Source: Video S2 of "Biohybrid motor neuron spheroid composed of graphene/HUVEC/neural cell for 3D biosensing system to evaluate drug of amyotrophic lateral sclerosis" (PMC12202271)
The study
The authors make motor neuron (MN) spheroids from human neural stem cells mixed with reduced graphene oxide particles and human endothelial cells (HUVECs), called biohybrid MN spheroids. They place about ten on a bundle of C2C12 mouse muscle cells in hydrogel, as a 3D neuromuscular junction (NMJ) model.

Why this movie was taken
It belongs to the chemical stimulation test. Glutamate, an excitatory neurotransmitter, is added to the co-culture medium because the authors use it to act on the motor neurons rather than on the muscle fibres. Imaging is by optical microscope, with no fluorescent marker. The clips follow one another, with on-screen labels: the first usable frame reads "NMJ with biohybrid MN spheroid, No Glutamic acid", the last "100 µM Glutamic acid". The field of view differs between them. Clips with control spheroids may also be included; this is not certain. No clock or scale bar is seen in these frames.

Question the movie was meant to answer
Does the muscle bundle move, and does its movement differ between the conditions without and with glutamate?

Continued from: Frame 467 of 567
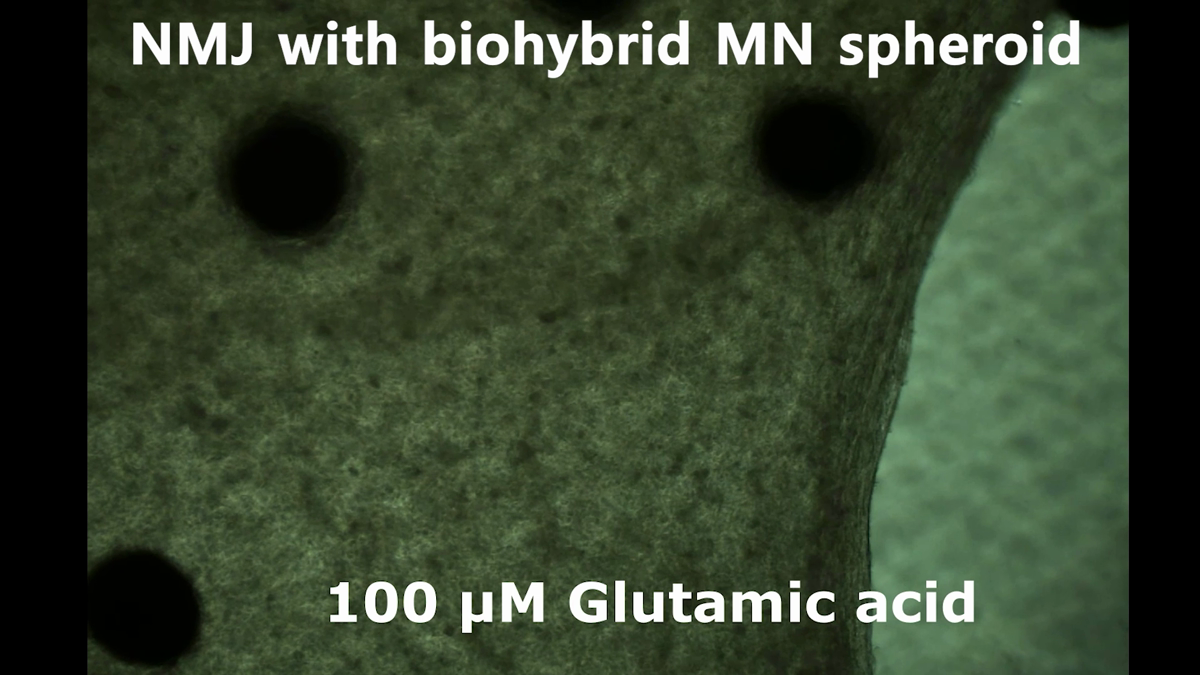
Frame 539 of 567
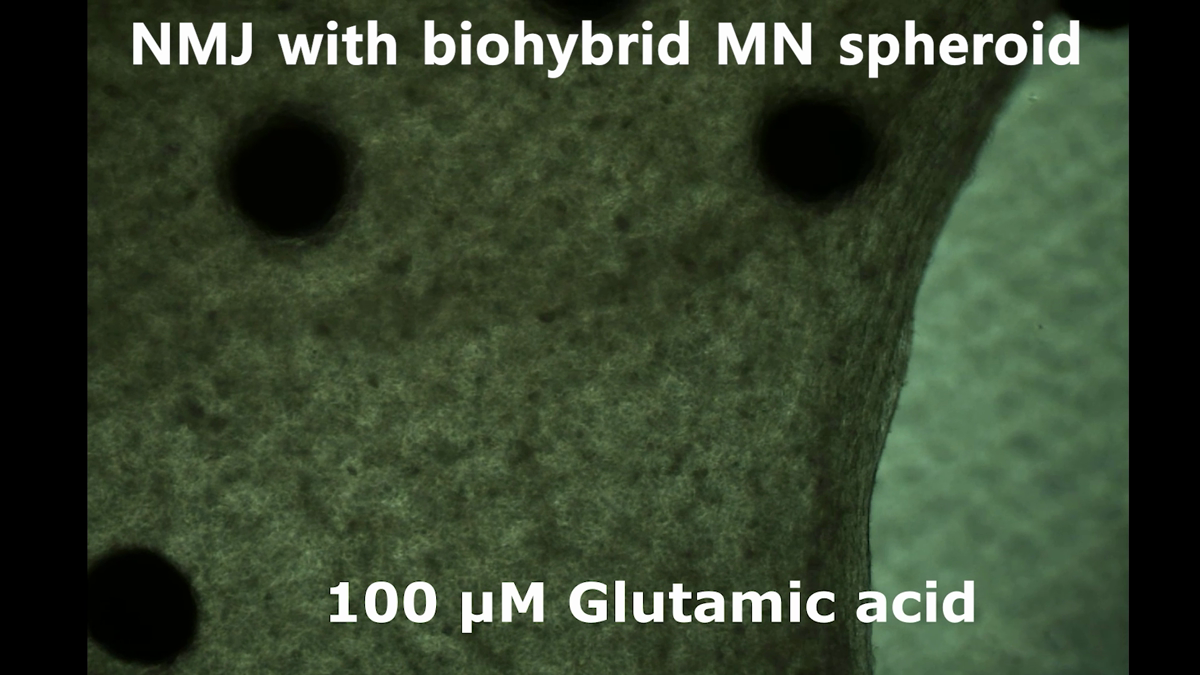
The muscle bundle makes its strongest pull of the recording and then weakens. At frame 473 the spheroid near the edge is carried 0.21 of its diameter toward and along the free margin. Pulls of 0.16, 0.09 and 0.16 follow at frames 485, 491 and 505. From frame 517 to frame 538 only small movements of 0.03 to 0.04 remain, and the tissue is near rest now.

Two of these small movements, near frames 520 and 534, differ in kind. The muscle along the margin bulges outward by about a tenth of a spheroid diameter, hardly sliding along the edge, while the deeper muscle barely moves. A separate, smaller group of fibres may be acting there without the rest. A contraction or recoil caught partway is also possible.

The drive, if glutamate causes it, therefore varies from nearly whole-field recruitment to weak local activity. Glutamate receptor desensitisation, transmitter depletion or chance could explain the weak phase. The resting position is unchanged, so the muscle has not gone into contracture.

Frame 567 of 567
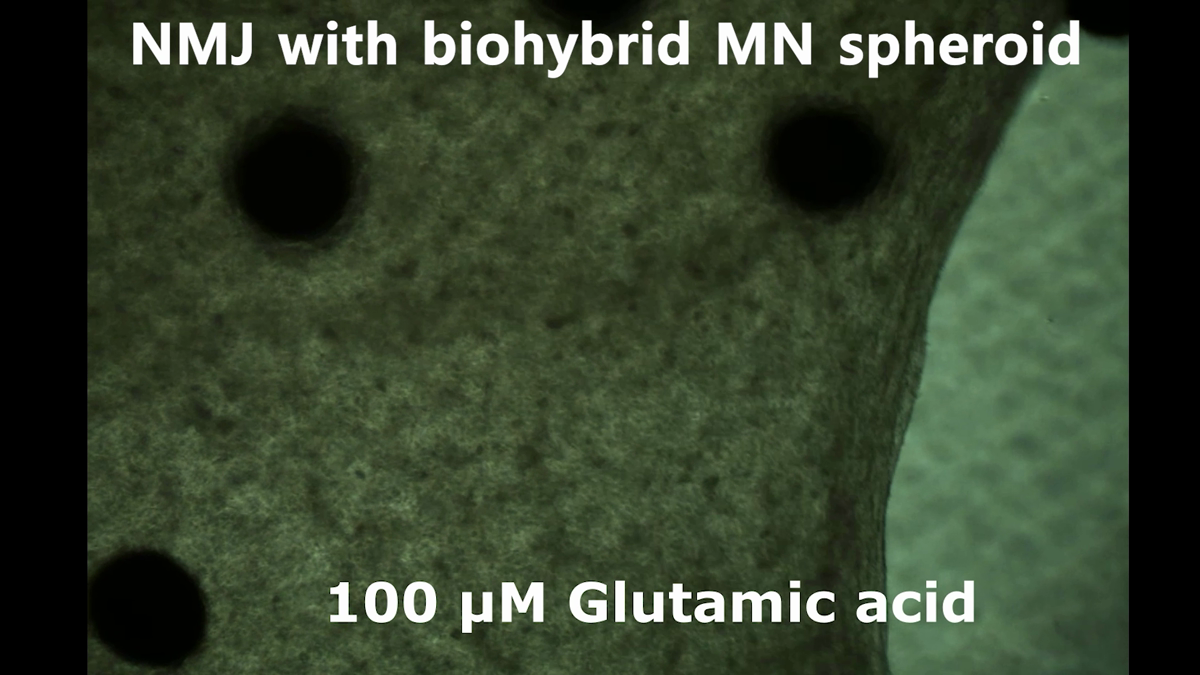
The muscle bundle recovers from its weak phase and pulls three times with glutamate present, at frames 545, 557 and 566. The spheroid near the edge moves 0.12, 0.08 and then 0.15 of its diameter toward and along the margin, and the recording ends with it displaced. The intervals, 12 and 9 frames, are the same quick beat as before the weak phase. The deeper spheroid moves a little under half as far, so the whole bundle is again stretched in the usual direction.

The return of strong pulls shows that the weak phase was not fatigue, damage or a lasting loss of transmission. The usual group of fibres is being recruited together again, with calcium clearing from the myotubes between beats.

Overall, the bundle beats both without and with glutamate, and it beats more often and often harder with it. This fits stronger motor neuron drive, but repositioning, unknown playback speed and the lack of a muscle-only control or synaptic blockade leave the cause unproven.

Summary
Motor neurons in the spheroids are expected to release acetylcholine onto C2C12 myotubes, triggering calcium release and shortening; axons, synapses and calcium cannot be seen here. Without glutamate (frames 1 to 246), the bundle twitches about fourteen times in a regular rhythm, roughly every 16 frames. Each twitch carries the edge spheroid 0.04 to 0.15 of its diameter toward and along the free margin, and the gel then recoils. At frame 247 the same tissue appears repositioned, now with 100 µM glutamate; the label had already changed, over the end of the untreated recording. The bundle then pulls about 28 times in 321 frames, commonly every 10 to 12 frames, by up to 0.21 of a spheroid diameter (frame 473). It weakens in frames 517–538 and recovers by frame 545. Deeper muscle moves about half as far. The tissue returns to the same resting place between pulls, without lasting contracture. Apparent holds are repeated pictures, so twitch duration cannot be read.

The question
Yes, the bundle moves in both conditions, and its movement differs. The background beside the bundle stays still while the tissue stretches unequally, so this is contraction and not a moving stage or dish. With glutamate the pulls are about one and a half times as frequent per frame (about 8.7 against 5.7 per 100 frames). The typical pull grows from about 0.11 to 0.14 of a spheroid diameter, and about twelve pulls exceed the largest one without glutamate.

This agrees with another motor neuron and muscle co-culture, in which more glutamate gave more frequent twitches, although smaller ones, and curare stopped them (PMC6444989). The cause is still not shown here. The recording is of one tissue, the addition is not seen, the tissue was repositioned, and there is no vehicle, muscle-only or blocked control. Real time is unknown; the pictures refresh at a similar pace in both recordings, so different playback speeds have no support but are not excluded. Slow refreshing also blurs the size of individual pulls.

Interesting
1. The untreated bundle keeps a beat (frames 6, 22, 38, 54 and on to 240) even as its strength varies. I am confident of the rhythm, not of its source. The study's other clip, of spontaneous muscle contraction, shows a bundle twitching with no spheroid in view, so myotubes may pace themselves; motor neurons may also drive them. Tubocurarine should stop a nerve-driven beat and spare a muscle-driven one.

2. The tissue near the margin moves roughly twice as far as deeper tissue in both conditions (frames 122 and 473), where fine streaks suggest aligned cells. These fibres may contract more strongly, or the free edge may be more compliant. I am sure of the gradient, unsure of the cause. Strain mapping with calcium imaging, then staining for myosin and acetylcholine receptors, would separate these.

3. During the weak phase the margin twice bulges outward while deeper muscle barely moves (frames 520 and 534), unlike the usual slanting pull of the whole field. A smaller fibre group may be active alone, perhaps innervated separately. My confidence is low, since slow sampling could catch a pull partway. Faster imaging with calcium reporters in muscle and neurons would test it.

